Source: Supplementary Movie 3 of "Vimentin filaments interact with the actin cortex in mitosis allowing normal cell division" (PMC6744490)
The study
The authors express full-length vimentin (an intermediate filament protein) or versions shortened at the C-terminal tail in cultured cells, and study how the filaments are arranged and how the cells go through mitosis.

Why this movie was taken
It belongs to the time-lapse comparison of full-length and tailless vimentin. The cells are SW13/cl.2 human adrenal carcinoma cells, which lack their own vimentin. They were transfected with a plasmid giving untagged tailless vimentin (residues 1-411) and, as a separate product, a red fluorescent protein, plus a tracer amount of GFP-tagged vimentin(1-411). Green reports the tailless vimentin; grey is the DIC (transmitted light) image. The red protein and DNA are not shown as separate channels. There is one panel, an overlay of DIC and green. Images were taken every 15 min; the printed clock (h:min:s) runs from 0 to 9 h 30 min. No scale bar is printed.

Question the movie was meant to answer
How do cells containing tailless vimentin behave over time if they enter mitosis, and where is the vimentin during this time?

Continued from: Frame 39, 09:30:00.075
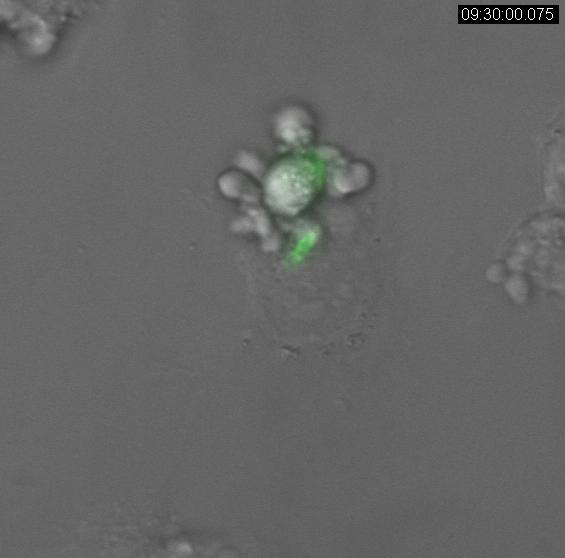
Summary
Tailless vimentin, the only vimentin these cells contain, gathers into one compact juxtanuclear body, probably of bundled filaments, rather than an extended network. During the first two hours, one cell's nucleus turns in bursts of 30–40° and its looped body travels around with it, suggesting mechanical coupling. Nucleoli become unrecognisable at 02:15 and the cell rounds by 02:30, probably entering mitosis under Cdk1 control. It stays round without anaphase elongation or a furrow, possibly held by the spindle assembly checkpoint. Its vimentin remains off-centre until about 04:15, dims and passes the middle around 05:00, then lies on the opposite side. The cortex blebs and recovers repeatedly from 04:15, probably as actomyosin fails and rebuilds locally. After about 6.5 h of rounding, the cell fragments by 09:15, apparently by apoptosis, and its pieces still reshape at 09:30. A third cell at the field edge also collapses by 09:00, apparently without rounding first. The neighbour stays flat and undivided, its rod compact and pivoting.

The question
The movie answers partly. One expressing cell probably enters mitosis (02:15–02:30), stays rounded without visible division and dies by 09:15, an outcome the study's movie list calls mitotic catastrophe. Its vimentin passes from a juxtanuclear body (00:00–02:00) to an off-centre mass (02:30–03:15), then a dim, shifting haze (06:30), and finally a one-sided arc along the dying core (09:30). It never visibly forms a cage beneath the whole cortex or spreads evenly through the cytoplasm. Defocus and partial disassembly cannot be separated in the haze, though the signal's recovery at death argues against bleaching or wholesale loss. In companion movies, full-length vimentin spreads through the rounded cell, partly along its margin, and a cell divides within about an hour of rounding. Another tailless cell also divides in about an hour, with its compact body going to one daughter, so arrest is not inevitable. Without DNA or spindle signals, the mitotic stage and arrest remain inferred, and one cell cannot show that tail loss caused the outcome.

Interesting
1. The vimentin body follows the turning nucleus (00:45–01:45), travels on as nuclear movement becomes hard to follow (02:00), and loses its orientation as nucleoli disappear. Filaments may attach to the envelope, perhaps through plectin and nesprin-3, or share a perinuclear cytoskeleton. I am fairly confident of the co-movement, not the link. Test by imaging lamin and microtubules while depleting nesprin-3 or inhibiting dynein.

2. The neighbour's rod pivots while its nucleoli barely move, so coupling may vary between cells, with local forces acting on the rod. The pivoting is clear; its cause is a guess. Test with centrosome and microtubule labels, then nocodazole or actomyosin inhibitors.

3. Later protrusions (05:45–08:45) mostly form away from the vimentin mass. In other mitotic cells a vimentin layer under the actin cortex helps organise and strengthen it [PMC7423972], so cortex without vimentin might be weaker. But the first bleb formed beside the mass, and a spread cell without visible vimentin also blebs, so prolonged arrest, approaching death or general stress may suffice. Confidence is low. Test by mapping blebs against vimentin in three dimensions across many cells, with cortical stiffness measurements, a caspase reporter and arrested vimentin-free controls.

